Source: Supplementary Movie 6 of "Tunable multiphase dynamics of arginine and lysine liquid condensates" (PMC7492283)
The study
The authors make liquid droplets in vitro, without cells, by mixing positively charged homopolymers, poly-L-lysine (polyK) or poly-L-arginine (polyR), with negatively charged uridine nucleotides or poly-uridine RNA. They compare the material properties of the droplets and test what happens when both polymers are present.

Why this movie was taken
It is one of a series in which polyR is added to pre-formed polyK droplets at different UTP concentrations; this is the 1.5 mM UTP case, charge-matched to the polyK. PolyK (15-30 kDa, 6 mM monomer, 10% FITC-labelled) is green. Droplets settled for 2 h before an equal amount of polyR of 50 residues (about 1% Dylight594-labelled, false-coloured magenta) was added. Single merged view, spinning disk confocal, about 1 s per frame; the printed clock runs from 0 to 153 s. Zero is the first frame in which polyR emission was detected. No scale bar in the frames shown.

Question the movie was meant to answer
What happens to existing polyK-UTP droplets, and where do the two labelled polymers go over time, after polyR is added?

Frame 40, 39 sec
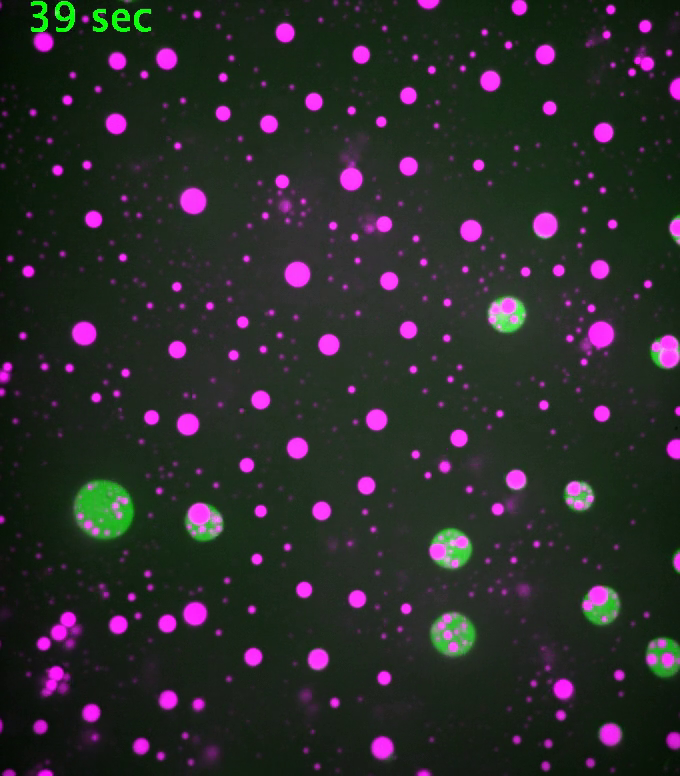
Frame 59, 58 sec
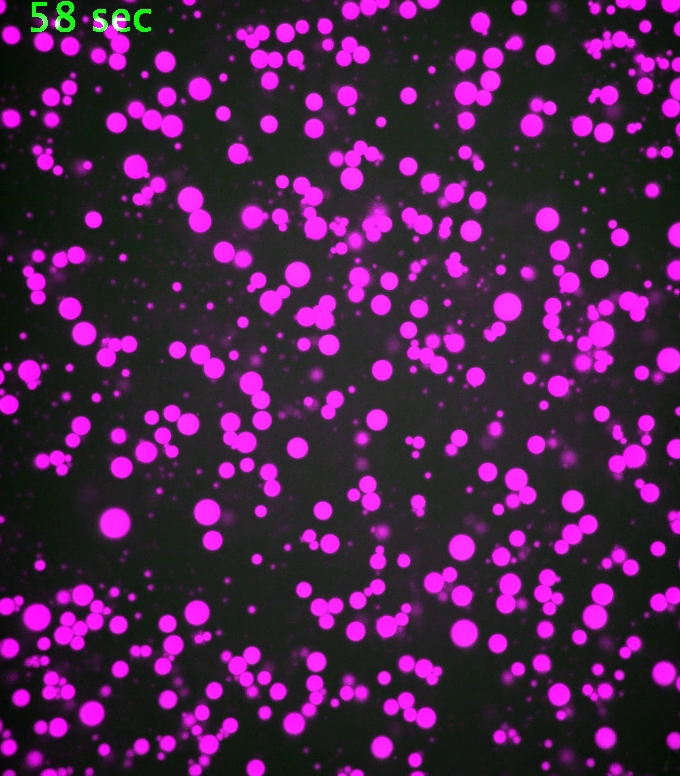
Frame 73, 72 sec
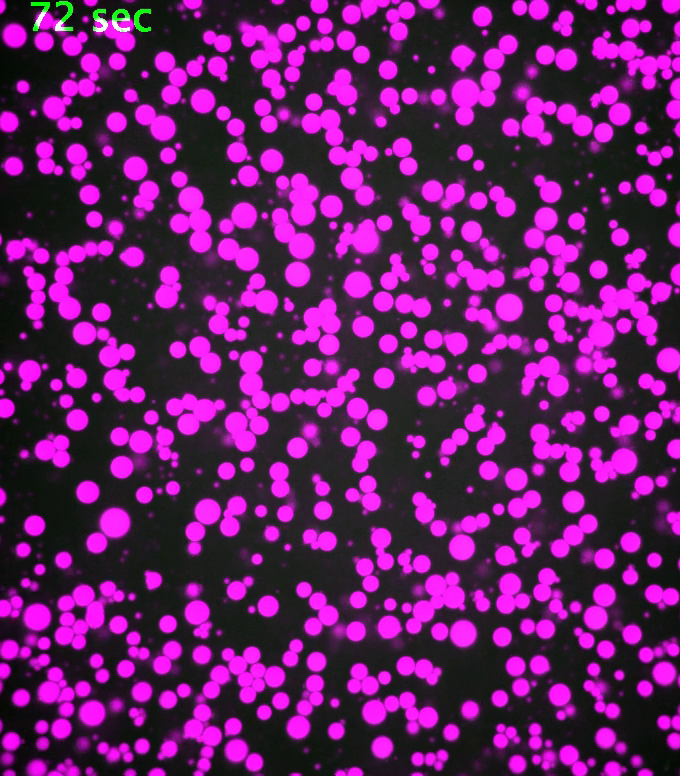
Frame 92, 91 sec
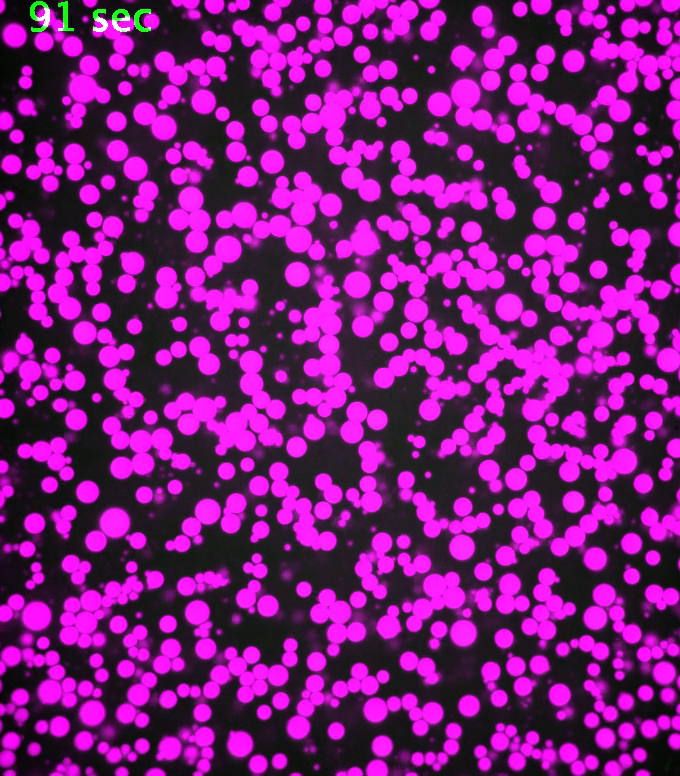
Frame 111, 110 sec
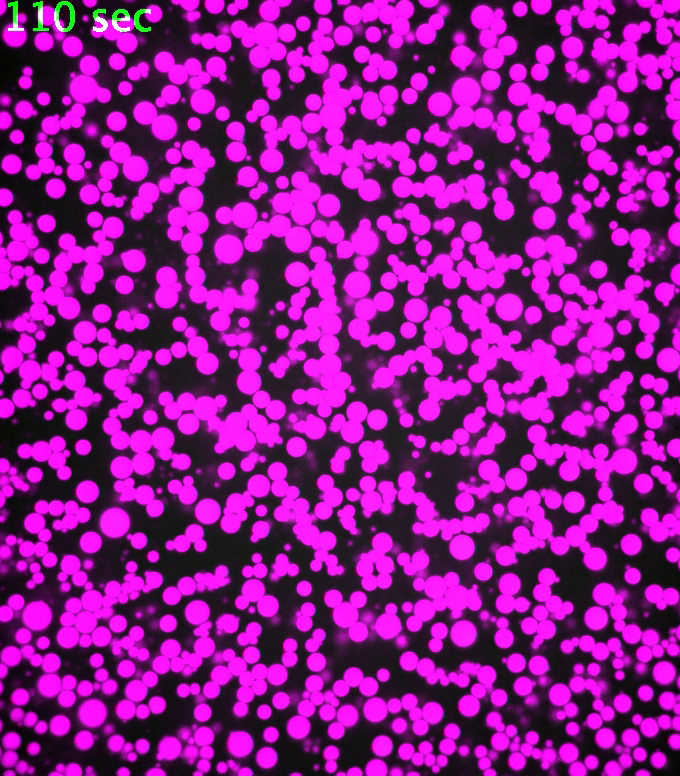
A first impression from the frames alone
Most of the final polyR condensate seems to form outside the settled polyK droplets, so in-droplet exchange may be the minor route. Frames: when the polyK phase is lost (47-48 s), polyR droplets at former polyK sites cover only a small part of the field. The droplets that settle afterwards cover several times more, and none arrives with a visible polyK shell. Background: the polyK droplets had settled for 2 h and UTP was charge-matched, so the solution above should have held few droplets and little spare UTP. Inference: much of the UTP in the later droplets may have left dissolving polyK droplets and condensed with polyR in solution. Alternatively, pipetting resuspended polyK droplets that then converted, or droplets drifted in from outside the field. This is a mass-balance puzzle that local replacement alone does not explain.

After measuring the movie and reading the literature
Most polyarginine arrives after the old droplets vanish
When polyarginine is added to settled polylysine droplets in this one movie, what grows inside the old droplets is only about a tenth of the polyarginine finally seen in the imaged plane; the rest lands later as shell-free droplets, and where those formed is not known.

Three tests this claim needs cannot be made from the files: UTP is unlabelled, there is no view above the glass, and no buffer-only addition is shown. What follows separates what is seen in one movie from what is guessed.

Seen. When the last polyK droplet vanishes at 47 s, polyR covers 10.8% of the field; by the end it covers 58%. Volume rises about sevenfold at four thresholds. Droplets that grew inside polyK hold about 7% of the final in-plane volume, and everything present at 47 s holds 14%. Residents do not simply grow: 114 followed from frame 49 to 65 keep their radius (ratio 0.997). The increase is new droplets. Of 423 first seen at frames 49-79, none carries a polyK shell, whereas 53 of 56 seen at frames 28-40 do by the same measure. Most, 275 of 423, appear near full size; blurred spots precede them. A looser count of fused clumps gives 34% in place, still a minority.

Each large polyK droplet leaves a polyR droplet of about 5% of its sphere volume, or 9% if it was a hemisphere. Most of its material therefore went elsewhere.

Inferred. The likeliest source is polyR condensing with UTP in the fluid above, then settling. The reader supposed charge matching leaves little UTP there. The paper's phase diagram weakens that: polyR50 forms droplets at UTP levels where polyK50 does not. Movie 8 shows polyR growing on bare glass beside intact polyK, and Movie 7 gains many off-site droplets (446 of 497 components at 120 s). Whether released UTP dominates is unknown.

Against. Premixed polyK and polyR at 1.5 mM UTP are sparse at 5 min, so quick crowding may need a concentrated source, such as suspended polyK droplets that converted before landing. The reverse-order Movie 2 shows almost no landing (0-6 components), but polyR may resuspend less easily. Off-site volume is lower in the two movies with more UTP. pU10 and pU50 show little influx.

The paper plots the delayed rise in Fig. 5b but writes of droplets 'entirely replaced', with no split of routes in the passages read. Loss of a shared partner with new droplets forming is known from another peptide-RNA system. What is left is a measured correction to how this movie is read: inversion seen inside droplets is real, but accounts for a small part of the final polyR here.

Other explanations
1. Suspended polyK droplets (resuspended by pipetting or never settled) convert, lose their shell, then fall. FOR: droplets move and a cleared patch appears at addition in Movies 7 and 8; in-place conversion takes well under a minute; premixed droplets at 1.5 mM UTP are few at 5 min, so fast, large arrivals fit a concentrated source. AGAINST: 0 of 423 late arrivals have a shell, though this is expected if conversion finished before landing; in Movie 2 only 0-6 of about 120-156 components lie on initially empty pixels at any sampled time. That control uses polyR, which is more viscous and may lift less readily. About 30%.

2. Leftover supernatant UTP alone. FOR: Fig. 2b; off-site polyR precedes polyK loss in Movie 8 (379k px3 at frame 100 while polyK still covers 12%). AGAINST: off-site volume is largest where total UTP is lowest (about 5.0 million px3 in the main movie at frame 152, 3.6 and 1.5 million in Movies 7 and 8 at frame 198), though speed, droplet size and field differ. About 30%.

3. Sideways or convective supply from beyond the field. AGAINST: off-site droplets move a median 3.5 px in 12 frames. Transport above the plane is not seen. About 10%, may combine with others.

4. Artefact of threshold, saturation or focus. AGAINST: four thresholds, and unchanged size of 114 resident droplets. About 2%.

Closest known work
PMC7492283 (source, opened): nearest; same data and the same delayed coverage rise in Fig. 5b, read as replacement.
PMC7870978 (opened, selected passages): nearest other paper. RNA takes the shared arginine-rich peptide from PLP-RRP droplets; these dissolve or demix while RRP-RNA droplets form; buffer control and remote addition included. Differs in chemistry; no in-place versus outside balance found in what I read.
PMC6606616 (opened, selected passages): lysine/RNA and arginine/RNA coacervates, dissolution by acetylation; no polyR-for-polyK exchange found.
PMC9828839, PMC12490016 (search openings only, not opened): fueled multiphase coacervates; heparin displacing ssDNA from protamine.
LEFT AS NEW: only the apportioning for this movie, about 7-14% in place by volume, and the 0 of 423 shell count.

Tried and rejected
Results against my reading or withdrawn:
- Shell comparison of 316 and 63 droplets was partly circular; replaced by the time-only count.
- Of 58 droplets first seen at frames 41-47, 7 have a green ring; I did not separate in-place droplets from shelled arrivals among them.
- 148 of 423 late droplets appear at under 0.8 of later size, so 'ready-made' fits most, not all.
- Late fused-clump accounting gives 34% in place.
- Premixed 1.5 mM UTP is sparse at 5 min.
- Off-site volume falls, not rises, with total UTP across three single recordings; green-free component area share still reaches 0.79 and 0.73 at best in Movies 7 and 8.
- pU10 polyK area falls from 0.638 to 0.002 with polyR only 0.069, so low yield alone does not show re-condensation.
- Movie 2: component count and area decline as magenta dims, 154 to 120 and 0.349 to 0.201, so the control is weaker late.
- A trend of in-place yield with UTP: share near polyK loss is similar in all three (about 55-75%); dropped.
- First pU thresholds caught the scale bar; redone. Tracking identity decays in pile-up. A check failed and was rerun as a check.
- No settling height is claimed; well depth and density were not found.

